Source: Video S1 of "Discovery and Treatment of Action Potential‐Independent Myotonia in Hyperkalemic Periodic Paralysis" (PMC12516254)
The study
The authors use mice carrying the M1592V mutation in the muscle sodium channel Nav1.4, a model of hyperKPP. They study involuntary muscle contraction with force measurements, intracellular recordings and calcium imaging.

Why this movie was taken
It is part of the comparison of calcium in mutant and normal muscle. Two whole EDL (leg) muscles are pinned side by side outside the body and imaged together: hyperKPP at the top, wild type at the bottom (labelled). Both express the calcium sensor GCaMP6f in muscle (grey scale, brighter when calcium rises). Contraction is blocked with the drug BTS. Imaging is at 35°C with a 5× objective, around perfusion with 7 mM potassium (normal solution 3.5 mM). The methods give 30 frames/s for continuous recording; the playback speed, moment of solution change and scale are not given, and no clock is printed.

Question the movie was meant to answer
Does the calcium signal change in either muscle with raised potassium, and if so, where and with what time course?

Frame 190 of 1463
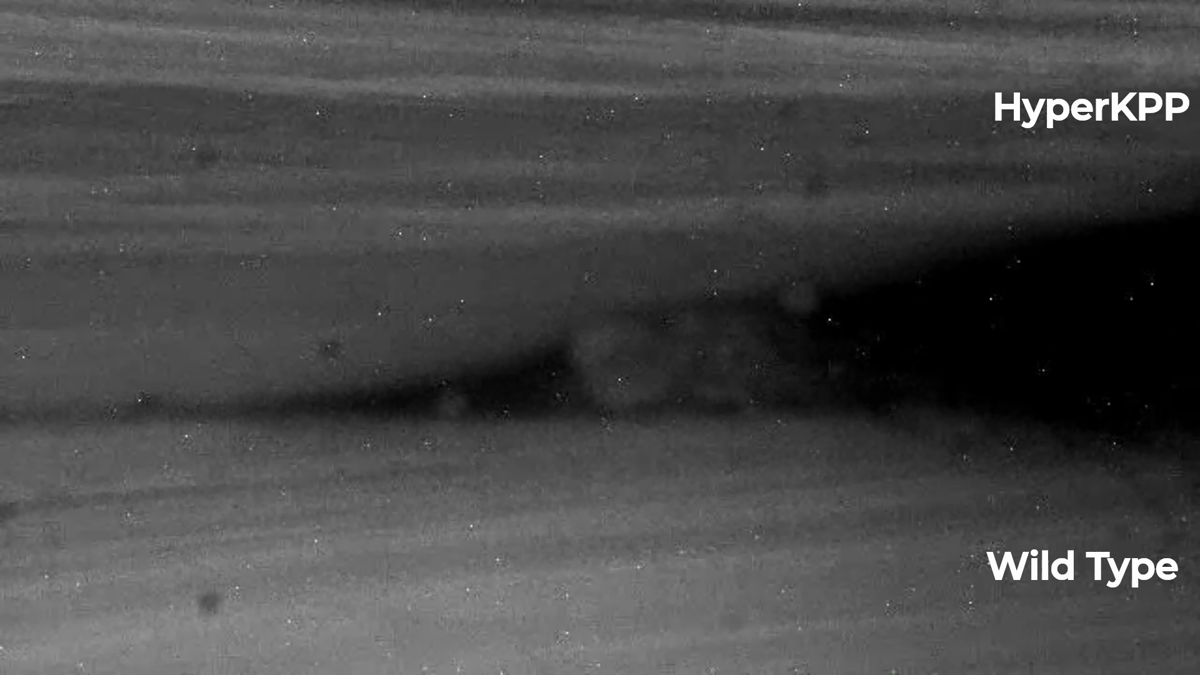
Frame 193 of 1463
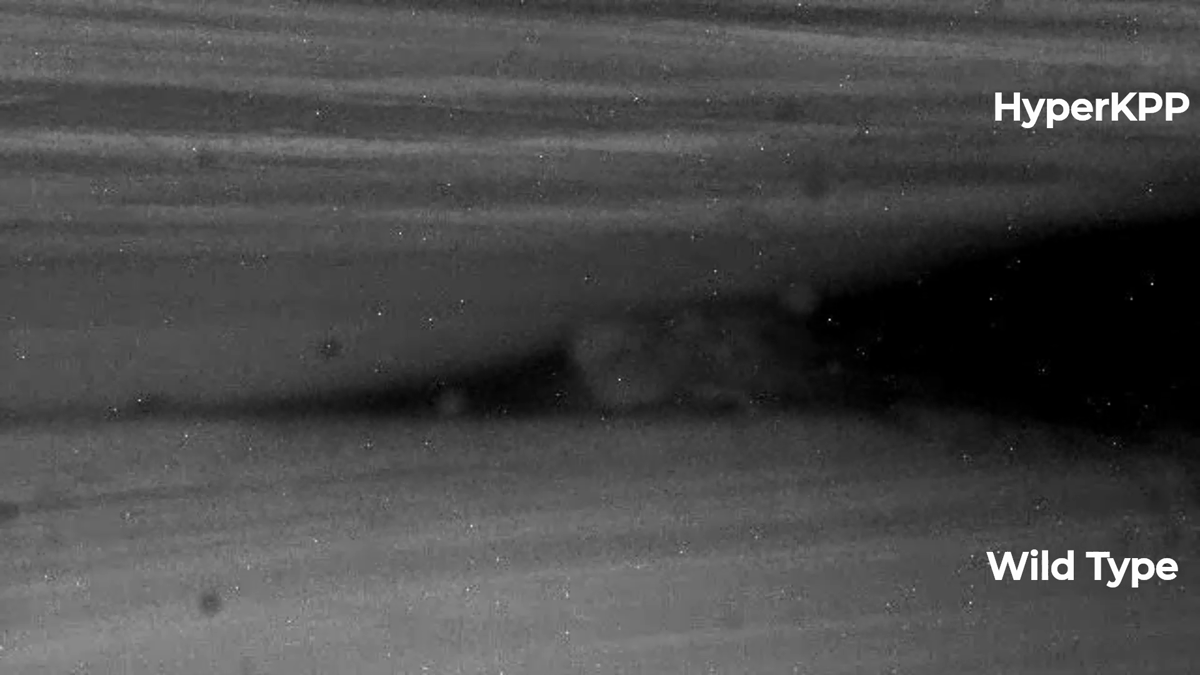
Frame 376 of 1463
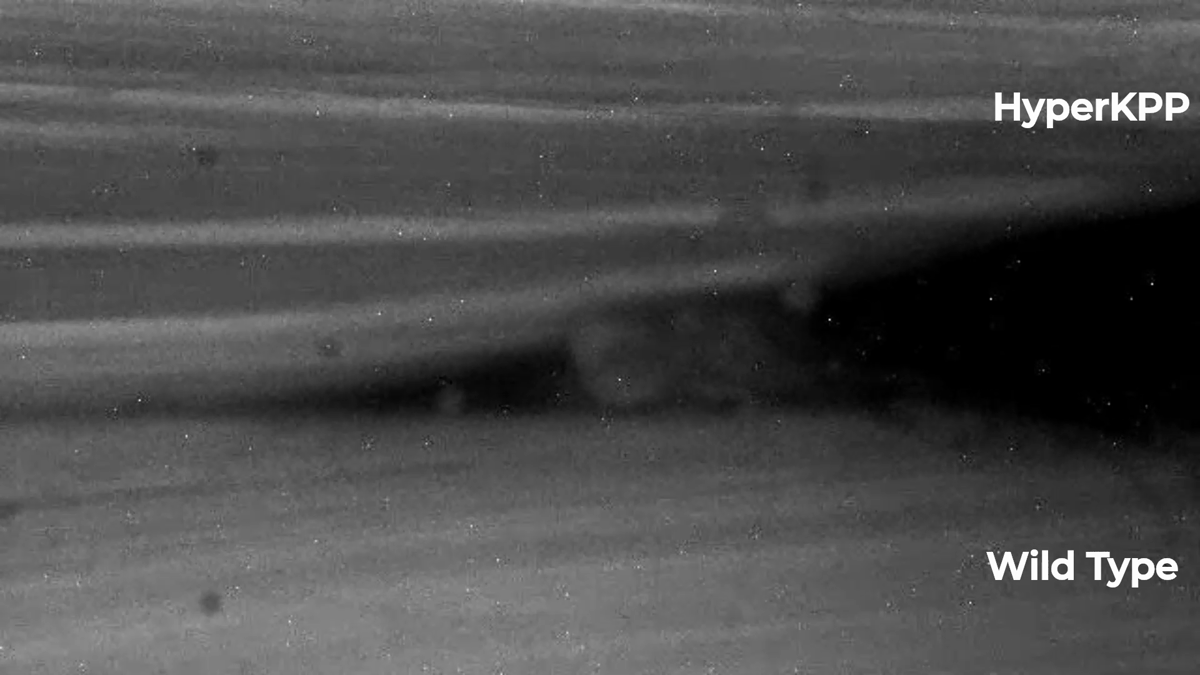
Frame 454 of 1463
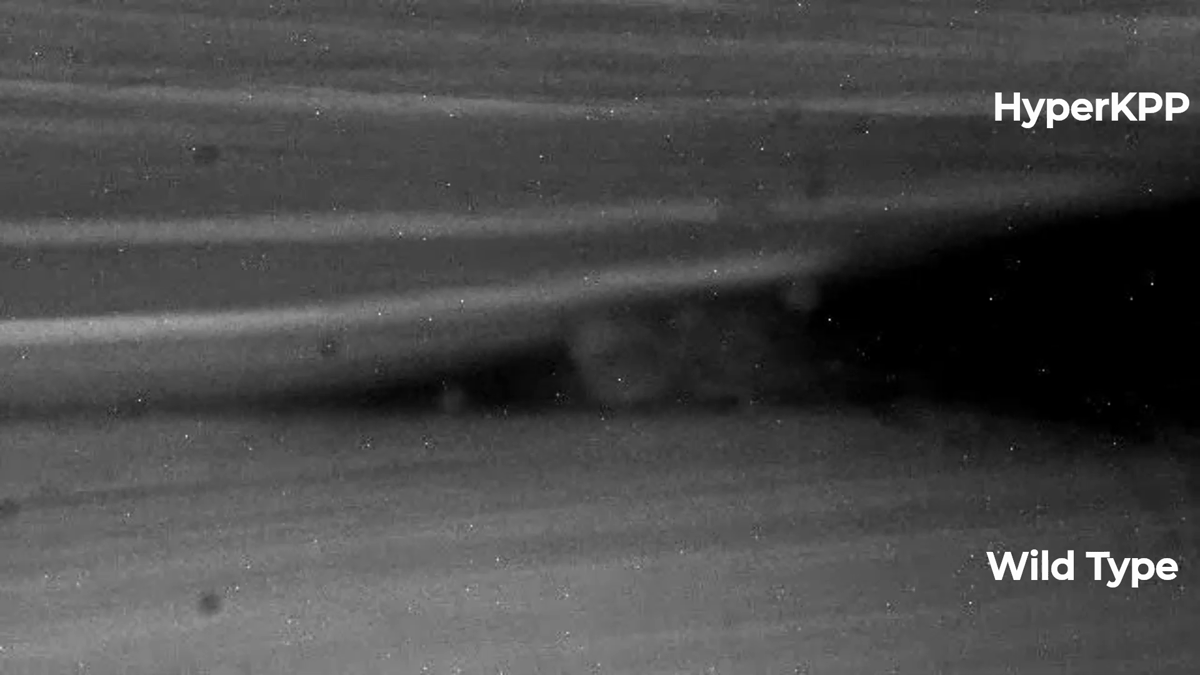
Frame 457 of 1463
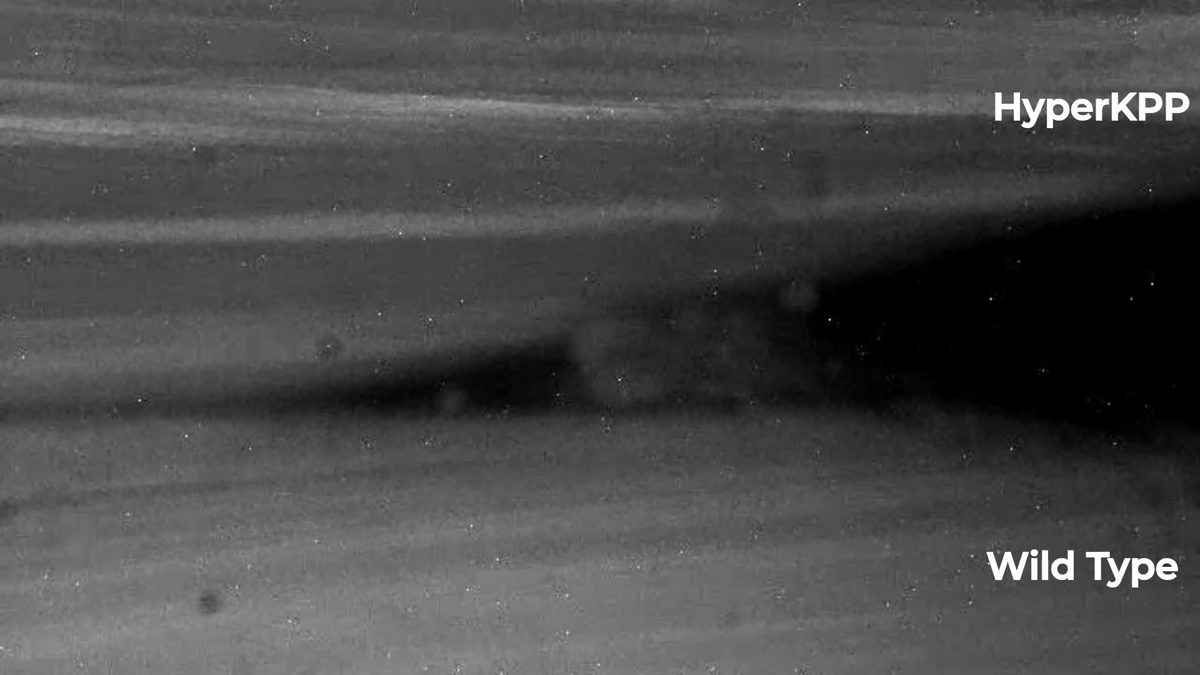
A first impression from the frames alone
An outer-to-free-edge sequence of calcium activity appears to run twice. Seen in the sampled frames and notes: outer fibres switch on (53-126), then an inner fibre (about 200), then the free-edge territory (about 250-495), then a lull. The same order returns: outer group (770-817), inner-border fibres (about 880), a fibre nearer the edge (about 940), the edge territory (1043-1086) and the edge fibre (1114 on), while the outer zone fades behind. The outer zone then rises again near 1320. The free-edge territory, which had fired earlier, stayed dark through the strongest outer surge (817-877). Inference: a slow transverse wave of excitability with a silent recovery phase, carried by released potassium or set by slow Nav1.4 inactivation and recovery, could alternate the territories. Two passes are few, and the order is not strictly neighbour to neighbour.

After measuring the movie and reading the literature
One one-way muscle flare, not a repeating wave
In one potassium-challenged periodic-paralysis muscle, calcium activity flared across much of the visible muscle and then spread in a few steps to its free edge once, but the apparent earlier pass is fibres switching on in mixed order, so the movie does not show a repeating wave with a recovery phase.

Whether potassium, perfusion or channel recovery sets the order cannot be tested here: there is one muscle, no potassium or voltage recording, and no known flow direction. What can be tested is the order itself.

The first reader saw activity travel from the outer fibres to the free edge twice. After correcting the muscle's sideways drift, I find an ordered spread in one of the two passes.

The first pass is mixed. A fibre halfway to the edge is lit in frame 1 and a neighbour lights by about frame 25, before the outer onset at 53. Two separate depths come on together near 190, and outer fibres still light at 241, 331 and 457, when the edge is already active. Across 11 fibres, order against position gives rho 0.32, p 0.17; leaving out the three early fibres gives 0.68, and a band measure at low threshold also shows a trend. So a partial tendency remains. The lull is not silent.

The second episode is more ordered but starts mid-muscle. One fibre flashes from 700, neighbours step on at 796, and at 814-817 nearly all of the outer and middle zone rises within one 3-frame sample. The border of activity then waits and moves edgeward: of 14 later intervals, 4 edgeward, 9 still, 1 back. The outer zone falls to baseline. The late rise near 1320 is confined to the left, so it is not a third pass. Wild type stays flat and there is no sign of a splice.

The proposed recovery phase was tested by asking whether earlier activity kept fibres out of the surge. It did not overall: 21 of 29 previously active bands were recruited, against 3 of 11 inactive ones. A quiet strip beside the edge stayed out too. Against this, once position is allowed for, the relation is mildly negative (-0.19 to -0.38), and the edge fibres themselves had been active, so recovery in some fibres is not excluded.

The simplest account, inferred, is asynchronous myotonic firing, one near-synchronous surge, and late joining of edge fibres. Local potassium or perfusion may contribute.

The paper reports flashing and, in force traces, repeated brief bouts, and plots a small hump before a large peak in another layout, but not fibre order. Local potassium build-up near subsets of fibres was already proposed for this mouse (PMC4760441). The other movie shows the slow phase only. What is left is one modest, single-muscle pattern: late, stepwise joining of near-edge fibres.

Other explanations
(1) Local K+ from active fibres recruits neighbours after the surge: about 20%. For: the active border goes edgeward after strong firing in 4 intervals and back in 1. Against: the surge crosses y 37-248 in one sample; the border is static in 9 of 14 intervals; y~345 precedes y~318. Untested: K+.

(2) Slow wave with silent Nav1.4 recovery, as proposed: about 8%. Test: did earlier activity exclude fibres from the surge? Of 29 bands of 10 px active before (>30% above floor), 21 were recruited; of 11 inactive bands, 3 were. So earlier activity did not mean exclusion overall. The strip y 270-309, never above about 22% before, also stayed out (0 of 4 bands recruited); y 220-239, bright until about 590, joined. Against my reading: after controlling for position the relation turns mildly negative (-0.19 to -0.38), as recovery would predict; the y~245 fibre, flashing until 813, grew only +17% to -3%; and the edge bands themselves (y 310-370) had been active. Bands are not independent and baseline activity limits growth, so recovery in some fibres is not excluded.

(3) Perfusion front or K+ diffusion from one side: about 10%. For: one-way edge order in pass 2. Against: mixed pass 1, a fibre lit at frame 1. Flow direction and exchange time unknown.

(4) Movement, focus or editing artefact for the main events: about 2%. They survive motion correction and wild type shows no jump. Defocus at about 34-46 does create false onsets there, and deep fibres blur, so y is not depth.

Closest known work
Nearest: PMC12516254 (source, opened): same movie, flashing fibres, repeated brief bouts; no fibre order. 
PMC4760441 (opened at passages): same M1592V mouse; spontaneous contractions and unstable unstimulated force, and the proposal that hyperexcitability raises interstitial K+ 'locally near subsets of myofibers', giving partial force loss. Same: subsets of fibres, local K+. Differs: force and EMG, no imaging, no spatial order. 
PMC8079152 (opened at passages): myotonia congenita mice; plateau potentials with highly variable duration between fibres; K+ build-up in t-tubules discussed. Differs: other gene, single-fibre recordings. 
PMC11461784 (abstract only): t-tubule K+ build-up in myotonia. 
Ten searches found no transverse recruitment sequence in myotonic muscle. LEFT AS NEW: only the fibre order, in one episode of one muscle: near-edge fibres join late, in steps.

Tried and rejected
All-event step detection gave no relation of time to position (rho 0.18, p 0.42 for 1-500; 0.44, p 0.08 for 53-500; -0.01 for 770-1200); it mixes first onsets, repeats and defocus. First-crossing per band gave stronger trends, but bands are not independent and window starts censor fibres already on. Edge tracking by gradient was unstable because bright fibres move the apparent edge; replaced by patch registration. Splice at 817 rejected. Playback speed not recoverable: flash spacing 6-9 file frames but sampled every 3, so no speeds in seconds. My earlier statement that the y~245 flashing fibre joined the surge is withdrawn.

